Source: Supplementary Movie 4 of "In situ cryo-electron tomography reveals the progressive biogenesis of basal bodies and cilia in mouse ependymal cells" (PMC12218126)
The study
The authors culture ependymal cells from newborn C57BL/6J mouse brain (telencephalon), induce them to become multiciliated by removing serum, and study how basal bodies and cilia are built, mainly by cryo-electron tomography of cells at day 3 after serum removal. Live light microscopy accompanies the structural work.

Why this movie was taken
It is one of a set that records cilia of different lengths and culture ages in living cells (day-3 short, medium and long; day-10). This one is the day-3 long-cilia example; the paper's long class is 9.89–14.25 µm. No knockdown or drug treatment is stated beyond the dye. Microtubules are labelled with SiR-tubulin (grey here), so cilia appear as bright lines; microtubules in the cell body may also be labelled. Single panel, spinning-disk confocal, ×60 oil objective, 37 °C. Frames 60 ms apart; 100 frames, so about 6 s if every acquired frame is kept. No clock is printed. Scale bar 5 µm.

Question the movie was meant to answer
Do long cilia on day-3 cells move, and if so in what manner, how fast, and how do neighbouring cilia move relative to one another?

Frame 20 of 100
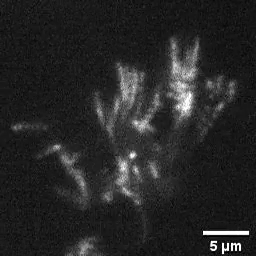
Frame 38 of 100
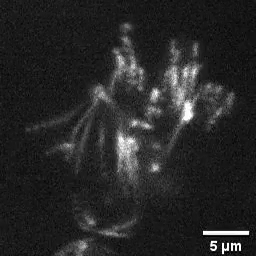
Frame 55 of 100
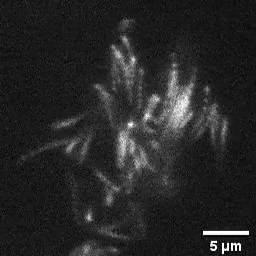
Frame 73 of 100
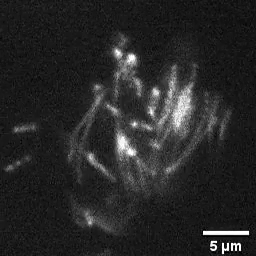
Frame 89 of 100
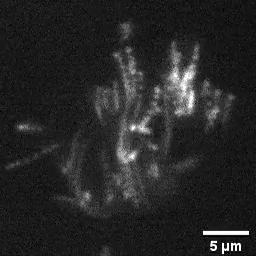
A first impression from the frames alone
Two rhythms coexist in one tuft and slip past each other without locking. Seen: the right side repeats near every three frames, while upper poses change progressively along the same three-frame series (17-32 and 34-49) and bright upper spots return at different right-hand phases (1, 32, 57, 73). Established: hydrodynamic coupling and common basal-body polarity can synchronise neighbouring cilia. Inference: coupling is strong inside each group but weak across the gap, perhaps because polarity patches have formed before cell-wide alignment, or because rates differ with length or local ATP. Two neighbouring cells whose tufts overlap in projection is a serious alternative. A useful test of coupling is whether slip is uniform or pauses at a preferred phase difference.

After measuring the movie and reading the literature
Several beat rhythms inside one cilia tuft
In one tuft of beating brain-cell cilia, neighbouring groups keep separate rhythms and drift past each other, whereas the one older tuft examined keeps a single rhythm throughout; whether the young tuft is one cell is unknown.

Three tests that would settle the biology cannot be run on this file: a border label to show one cell, faster imaging to give true rates, and a perturbation to give a cause. What follows rests on one long-cilia day-3 tuft recorded for six seconds.

In that tuft the cilia do not share one rhythm. The right group has an apparent rate of 0.336 cycles per frame and the upper, centre and left groups 0.365-0.367; far-right cilia run near 0.44 less steadily. All exceed frame-shuffled nulls, the left group narrowly. The decisive test uses separate pixels: phase read from one part must predict another part. Right subregions explain 36-60% of each other, upper, centre and left 28-49% of each other, and the two sets explain essentially nothing across the gap. A fit-free comparison of when poses recur gives the same blocks. Right and main groups slip by 2.7 cycles, about one lap every two seconds, while staying within 0.1-0.2 cycle internally. The border is 1-2 um wide.

Several results narrow the claim. There are more than two rhythms. The main group wanders from 0.354 to 0.373, so it is locked within itself but not steady. Slip does not pause at a preferred phase, though three laps give little power. Sixty-millisecond sampling leaves 5.6 versus 6.1 Hz or 11.1 versus 10.5 Hz; the half-hertz gap survives either way.

Among three other movies, the day-10 tuft clearly lacks the effect: six regions share one clock. Short and medium tufts are only suggestive, since several regional peaks fail shuffle nulls or sit at Nyquist. One tuft per class cannot show maturation.

Weak coupling relative to rate difference is a fair inference from free slip. Polarity patches gain no support, because the right and upper groups seem to beat along similar axes. Overlap of two cells remains the main rival, at about 40%.

The paper says long cilia tend to beat coordinately, and Fig. 5d prints 10.0 Hz from three cilia of this tuft over five frames. By position they come from two of the groups, a difference five frames cannot reveal. No regional rates or slip were found in the text or searched supplements. Frequency patches limiting synchrony are known in zebrafish, there matched to individual cells. What is left as new is separate locked groups within one tuft-sized field of mouse ependymal cilia; it becomes notable only if a border label shows one cell.

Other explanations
1. Two or more neighbouring cells overlapping in projection (~40%). For: in zebrafish nose, rate patches fit individual cells; the bottom-edge structure at 0.18 looks like another cell. Against: field is about one tuft wide; only ~18% of day-3 cells are multiciliated (Fig. 1c), though they may cluster. Undecidable here.
2. Same true rate, apparent difference from 60 ms sampling (<3%). All pixels share the frame clock; equal true rates must give equal apparent rates. Different alias branches would widen the true gap.
3. Harmonic from two passes per beat (<3% for right/main). It does explain the 0.355 patch at day 10 (1-2x0.3225).
4. Phase wandering without a stable rate difference (~8%). For: main group wanders (0.354 to 0.373) and fixed-frequency fits to it are poor. Against: both halves keep the same order and slip accumulates 2.7 cycles in one direction.
5. Unequal drag under the coverslip as a contributor (~25%). Not testable.

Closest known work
Nearest, PMC9940908 (opened): zebrafish nose and adult brain have stable beat-frequency patches limiting synchrony to local domains; patches fit individual cells and cilia of one cell beat at similar frequency. Same: local locking, different neighbouring rates. Left as new: such groups inside one tuft-sized field of cultured mouse ependymal cilia, possibly in one cell.
PMC11870595 (opened): mouse ventricle; areas with slowed beating and no synchrony even within individual cells, linked to nNOS loss. Differs: general loss of synchrony, not locked groups slipping (passages read).
PMC7790191 (opened): mouse ependymal cultures; a cell is defined as connected pixels of similar frequency, so such a split would be counted as separate cells.
PMC10924229 (opened): cultured ependymal cilia, rates pooled across cells; no within-cell phase in passages read.
PMC9680496 (opened): review of hydrodynamic and cytoskeletal coupling.
PMC10933483 (not opened, abstract only): basal-body order in tracheal cells; a lead only.

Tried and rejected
Phase-dependent slip: none, p=0.83, under three laps. Shared rate fluctuations of right and main: r=0.30, significance not tested. Alias branch: folded beats and bead spacing on far-left cilia (~8.3 px) did not decide it. Day-10 0.355 patch: folded second harmonic. Own-clock explained variance: dropped as evidence because partly circular. Medium clock test: unstable at Nyquist. Short-cilia repeat: downgraded after shuffle nulls. Block-wise frequency spread: 50 frames too few, 2 short-cilia blocks passed.

